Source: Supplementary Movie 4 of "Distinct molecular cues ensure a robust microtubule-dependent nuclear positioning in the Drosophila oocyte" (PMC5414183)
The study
The authors film living, dissected Drosophila egg chambers to learn how the oocyte nucleus moves from the posterior to the antero-dorsal side of the oocyte at stages 6 to 7. They use genetics, drugs and laser ablation to test what forces microtubules apply to the nucleus.

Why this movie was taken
It is one of the short-term ablation tests. A pulsed ultraviolet picosecond laser (355 nm) was used to disrupt the microtubule network locally, here in the region between the anterior cortex of the oocyte and its nucleus, followed by spinning-disc confocal imaging. Jupiter-GFP, a microtubule-associated protein, labels the microtubules (shown in grey); the nucleus has no marker of its own. Single panel, 38 frames, with a printed clock running from 0 to 295 s (about 8 s per frame on average). The frames do not mark the ablated area, the moment of ablation or the orientation, and no scale bar is shown.

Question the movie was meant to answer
After local ablation between the anterior cortex and the nucleus, does the nucleus change position over the next minutes, and if so in which direction?

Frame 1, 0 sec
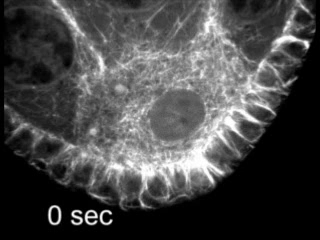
The oocyte still holds its nucleus toward the posterior, before or early in the migration to the antero-dorsal side that, in normal development, localises Gurken signalling and sets the dorsal-ventral axis. Nurse cells border the oocyte anteriorly, one showing a large, probably polyploid nucleus, and the follicular epithelium wraps its posterior and sides. The oocyte nucleus is the smooth oval that lacks the fibrous mesh but carries an even, diffuse Jupiter-GFP signal, far brighter than that nurse-cell nucleus. It sits much closer to the posterior follicle cells than to the nurse-cell border.

Microtubules fill the cytoplasm all around it: a mesh spans the gap to the anterior cortex, and fibres curve along the nuclear surface on the posterior side. The brightest signal, behind the nucleus, merges with the apical microtubules of the follicle cells, so it cannot all be credited to the oocyte.

Earlier work proposed that microtubules growing from centrosomes behind the nucleus push it forward; motors pulling from the anterior are the alternative. Cutting the anterior microtubules tests what they contribute. If they pull, the nucleus should fall back or stall; if they push against it, it should advance anteriorly. The anterior mesh shows no obvious gap, so I cannot tell whether the cut has been made, and one frame gives no motion.

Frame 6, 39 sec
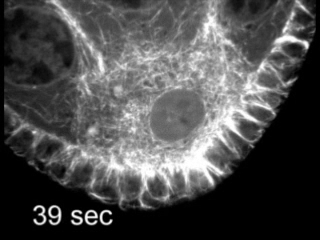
The oocyte nucleus holds its place over these 39 s: its distances to the anterior border and to the posterior follicle cells are essentially unchanged, and its outline keeps its smooth oval shape. The microtubules around it do not stand still. Individual fibres in the anterior mesh, and in the neighbouring nurse cells, change course from frame to frame, probably through growth, shrinkage and sliding, and some through drifting in or out of the focal plane.

By the end, the mesh just anterior to the nucleus looks coarser, with small dark pockets, and a fibre follows the anterior nuclear surface. The pockets could be organelles excluding Jupiter-GFP or local thinning; they do not form a clear cut.

Normal migration takes hours, so a still nucleus is expected if the network is intact. If the cut has already been made, the stillness argues against a large, rapidly released tension, but the frames cannot establish that.

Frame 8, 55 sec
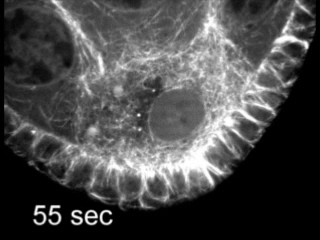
The microtubule network beside the oocyte nucleus has now been cut. Between 39 and 47 s the dense mesh along the nuclear flank facing the large-nucleus nurse cell collapses to about half its signal, leaving a dark strip, and by 55 s the loss extends along the nucleus into an enlarged pocket. That abruptness fits laser severing, followed by depolymerisation of the cut fibres, and the fibrous texture is lost too. Bleaching of Jupiter-GFP may add to the darkness, because the diffuse signal inside the nucleus also drops by about 13%. The mesh beyond the strip also thins, while microtubules behind the nucleus persist.

Two sharp bright spots appear with the strip and a third by 55 s; they are probably laser damage rather than centrosomes.

The nucleus stays smooth and free of cytoplasmic mesh, so its envelope seems intact. It neither recoils posteriorly nor advances: its anterior, cut-facing and posterior edges hold to within about 1% of its diameter. The earlier stillness therefore preceded the visible cut and says nothing about released tension.

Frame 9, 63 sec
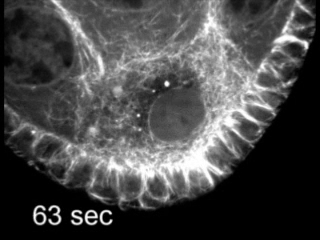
The cut now reaches the anterior face of the oocyte nucleus, so the nucleus has lost its dense microtubule contacts on two adjoining sides. In 8 s the mesh between its anterior surface and the nurse-cell border gives way to a dark zone next to the nucleus, and the fibre along that surface is reduced to faint fragments. Mesh survives farther out, near the anterior border and on the opposite flank, and the microtubules behind the nucleus look intact.

A large new bright spot and a fainter one beside it lie in the fresh gap, while the earlier spots remain where they were, only one of them clearly dimmer. Loss and spots have advanced together around the nucleus, which suggests laser pulses delivered one site after another rather than a single cut spreading by depolymerisation. The diffuse Jupiter-GFP inside the nucleus falls again, by about 15% in this step, so bleaching or loss of blurred light from nearby mesh accompanies the severing.

Support is now lopsided, yet the nucleus neither recoils posteriorly nor clearly advances. A large elastic pull from the severed fibres therefore seems unlikely, but a slow push from behind would need longer to show.

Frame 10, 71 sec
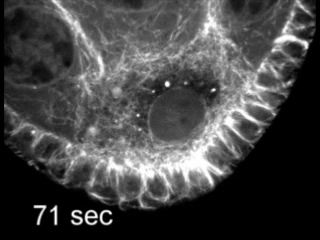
The oocyte nucleus has now lost its dense microtubule contacts across its whole anterior side. In 8 s the mesh over the shoulder facing away from the large-nucleus nurse cell, still dense at 63 s, gives way to a dark zone, so the cleared region forms a continuous arc around the nucleus. A new bright spot sits in this latest gap, again as expected if the laser steps from site to site. Earlier spots remain in place, some dimmer, which suggests local damage and little cytoplasmic flow.

Mesh persists near the anterior border but looks dimmer, perhaps from depolymerisation of severed fibres or bleaching. Microtubules behind the nucleus remain dense, and a thin Jupiter-GFP rim still marks parts of the nuclear edge.

The nucleus keeps its position and smooth shape. Losing the anterior network therefore releases no measurable backward recoil within seconds. The posterior network is now largely unopposed by anterior microtubules; if it pushes, slow forward drift should follow, resisted by viscous cytoplasm.

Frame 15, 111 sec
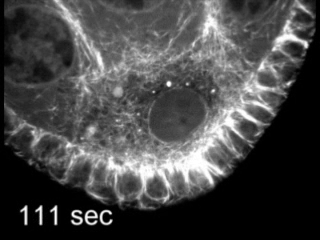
The oocyte begins to rebuild its microtubule network around the nucleus, but only partly. No new sharp bright spots appear after 71 s, so the laser cutting has probably ended. Over the next 40 s the dark arc takes on fine, tangled Jupiter-GFP texture, and its signal climbs from roughly 30-50% to roughly 50% of its pre-cut level. Mesh thickens on the flank facing the large-nucleus nurse cell and on the opposite shoulder, while the zone directly against the anterior nuclear surface remains the sparsest.

Regrowth from severed ends and invasion from the surviving mesh probably both contribute. Fresh Jupiter-GFP binding to bleached microtubules could also restore signal. The diffuse nuclear signal, about 40% below its pre-cut level, does not recover, which fits bleaching there. The old spots persist near their original sites, so bulk inflow of cytoplasm is unlikely to explain the filling.

The nucleus stays smooth and shows no anterior advance. Its posterior edge may have shifted very slightly toward the follicle cells, but nearby spots shift by a similar amount, so this could be specimen drift. The anterior mesh is still about half depleted, so a push from behind would remain only weakly opposed.

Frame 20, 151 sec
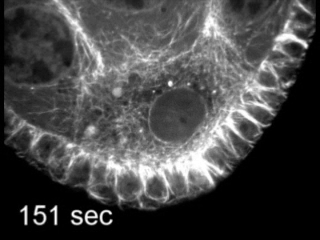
The oocyte keeps rebuilding its microtubules, but slowly and unevenly, and its nucleus stays put. On the flank facing the large-nucleus nurse cell, a loose tangle of fibres reaches close to the nucleus, though the signal there is still only a little over half its pre-cut level. Fibres fanning in from the nurse-cell junction on the other side look more extended, and the far shoulder brightens most, so regrowth may draw on the anterior cortex as well as on severed ends. The zone against the anterior nuclear surface stays sparse and holds small dark pockets, perhaps vesicles or lasting laser damage.

About 80 s after the last new spot, the nucleus shows no clear anterior advance or posterior retreat: its front edge lies within about 1% of its diameter of where it was before the cut. Its surface toward the follicle cells may be slightly flatter, which could mean contact forces or a change of focal plane. A smooth oval emerging in a neighbouring nurse cell suggests some focal drift, so part of the apparent regrowth may be new fibres entering the plane.

A weak, slow push from behind is still possible, but nothing here shows one.

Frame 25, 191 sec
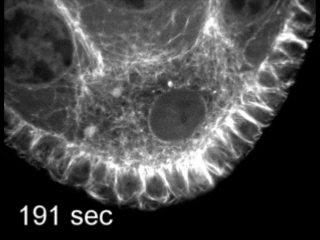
The oocyte's microtubule recovery is levelling off, and the nucleus does not clearly travel. Fine Jupiter-GFP texture lies across most of the space between the nucleus and the anterior border, but its brightness hardly rises over these 40 s and stays near 60% of the pre-cut level; only the shoulder away from the large-nucleus nurse cell gains noticeably. A narrow dark band with small pockets persists along the anterior shoulder facing that nurse cell. The persistent damage spots stay close to their old sites, so local regrowth remains more likely than inflow of cytoplasm. Uncut oocyte mesh is also dimming slowly, so part of the deficit is probably lost fluorescence rather than missing microtubules.

The posterior edge of the nucleus moves slightly away from the follicle cells while its anterior edge stays put or edges forward, and features inside the nucleus shift anteriorly by about 1% of its diameter. That is the direction a push from behind predicts, but it is tiny. A changed optical section could produce it, and the smooth oval in the neighbouring nurse cell has enlarged, which supports continuing focal drift.

About two minutes after the last new damage spot, no net push or pull is established, although the anterior mesh remains depleted.

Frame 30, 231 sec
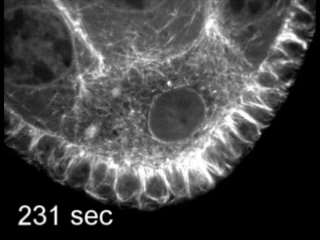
The oocyte nucleus holds its position to within a percent or two of its diameter while the microtubule network in front of it stays partly depleted. The narrow dark band along its anterior shoulder is now broken up by fine Jupiter-GFP texture, and a curved fibre spans part of the gap toward the nurse-cell border. Overall signal in the cut zone barely changes, at about 60% of its pre-cut level, so fibres seem to be rearranging more than accumulating. The old damage spots stay at their sites, one fading further, so the cytoplasm is not streaming.

The nucleus is again a rounded oval. Its anterior edge lies slightly farther forward and its edge toward the follicle cells slightly farther from them, a shift of about 1% of its diameter. A weak push from behind would do this, but a focal shift is an equally good explanation, since the smooth oval in the neighbouring nurse cell shrinks and fades over the same interval. The clearer Jupiter-GFP rim around parts of the nucleus could reflect that shift too, or more microtubules along the envelope.

About 160 s after the last new damage spot, the nucleus has not retreated, and any advance is at the limit of what one plane can show.

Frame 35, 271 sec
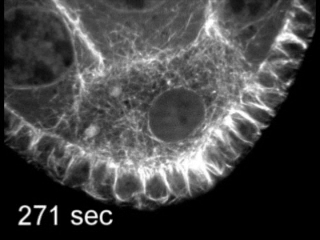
The oocyte reorganises its microtubules in the cut zone without restoring their former density, and its nucleus remains in place. On the flank facing the large-nucleus nurse cell, grainy Jupiter-GFP texture becomes a mesh of longer, distinct fibres, some appearing to converge beside the nucleus. This is consistent with regrowing microtubules elongating or bundling, perhaps around an organising site, though a small focal change could also sharpen them. Fine fibres cross parts of the anterior shoulder between small dark pockets. Signal across the cut zone stays near 60% of its pre-cut level. Uncut parts of the oocyte have dimmed by about a quarter, so bleaching accounts for some of this deficit but probably not all. The sharp damage spot in front of the nucleus dims without moving away, again arguing against streaming.

Fibres also rearrange in uncut nurse cells, so some of this change is ordinary microtubule turnover.

The nuclear rim is slightly fainter anteriorly, while a fibre along its posterior edge stands out more. Neither comes with clear displacement or indentation. About 200 s after the last new damage spot, the nucleus shows no retreat and at most a very small forward shift, even though the network ahead of it is still sparser than before the cut.

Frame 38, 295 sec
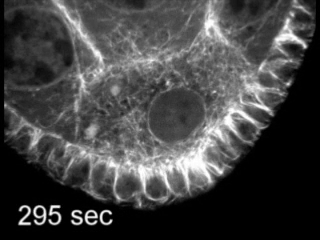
The oocyte ends the movie with its nucleus close to where it began and its anterior microtubules still incompletely recovered. On the flank facing the large-nucleus nurse cell, long fibres remain amid dark pockets, and signal in the cut zone slips by only about 3%, leaving it a little under 60% of its pre-cut level. The nurse-cell border sharpens over the same interval and fibres in the uncut nurse cell also change, so a small focal shift is likelier than renewed depolymerisation.

The nucleus keeps its rounded shape. Its front edge now lies about 2-3% of a nuclear diameter ahead of its pre-cut place, and features inside it about 2%, after allowing for drift of the follicle cells. Its posterior edge has hardly moved, so a changed optical section may explain much of this. No backward displacement has appeared in the 220 s since the last new damage spot.

The anterior network thus seems unnecessary for holding the nucleus in the short term, and no strong pull from it was released. A weak push from behind remains possible: published migration takes about two hours (PMC10814754), slow enough that normal progress over 220 s would be only a few percent of a nuclear diameter.

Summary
The oocyte nucleus normally migrates from the posterior to the antero-dorsal side in about two hours (PMC10814754), moved by the microtubules that surround it. At 0 s it lies near the posterior follicle cells in a dense Jupiter-GFP mesh. Up to 39 s, fibres turn over but the nucleus stays still.

From 47 to 71 s the mesh collapses site by site into an arc around the flank and anterior face of the nucleus, to roughly 30-50% of its former signal. New bright spots accompany it, probably laser damage. The abrupt loss of fibrous texture suggests severing and depolymerisation. Diffuse signal inside the nucleus also falls by about 40% and does not return, so bleaching probably contributes; microtubules behind the nucleus persist.

By 111 s fine mesh is returning, probably from severed ends, surviving mesh and the anterior cortex. Recovery levels off by about 190 s near 60% of the pre-cut signal, or about three-quarters after allowing for dimming of uncut oocyte mesh. The damage spots stay near their sites, so streaming is unlikely to refill the gap. The nucleus keeps its smooth shape throughout.

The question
The nucleus makes no clear move after the anterior cut. In the 80-100 s after cutting, its front edge stays within about 1% of its diameter of its old place. By 295 s the front edge lies 2-3%, and internal features about 2%, farther anterior. The posterior edge hardly moves, so focal change could explain this. It does not fall back.

In the study's companion movie, cutting behind the nucleus is captioned as shifting it posteriorly; there both edges move together, by about 4% of its diameter within about 90 s. The contrast argues against a strong anterior pull and suggests that posterior microtubules matter more for holding the nucleus forward. It fits the published view that the nucleus is mainly pushed (PMC10814754).

The answer is partial. The 63-111 s frames exclude large recoil and rapid advance. A slow push is not excluded, because normal migration would cover only a few percent of a nuclear diameter in this time, and one optical plane in one egg chamber cannot show movement in depth.

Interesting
1. A small dark region inside the nucleus keeps its place to within a few percent of the nuclear diameter from 0 to 295 s. The nucleus probably does not rotate in this plane either, so even lopsided microtubule loss produces no visible torque. Moderately sure; a chromatin or nuclear-body marker filmed in 3D would test it.

2. A thin Jupiter-GFP rim on the nucleus, partly visible before the cut, stands out after it and persists. Some microtubules may be held at the envelope and survive or regrow there; nucleation sites at the oocyte nuclear envelope are known, richer on its posterior half (PMC10814754). It could simply be unmasked by loss of surrounding mesh, or be focus-dependent. Low to moderate confidence; image envelope and growing-end (EB1) markers together, with a bleaching-only control.

3. Two soft, rounded bright bodies lie in the oocyte cytoplasm before the cut and persist to 295 s; one drifts by about a tenth of a nuclear diameter, half of that before or during the cut. They are not laser damage; they could be organelles, Jupiter-GFP aggregates or autofluorescence. Sure of their persistence, unsure of identity. Organelle and centrosome markers, and unlabelled controls, would separate these.

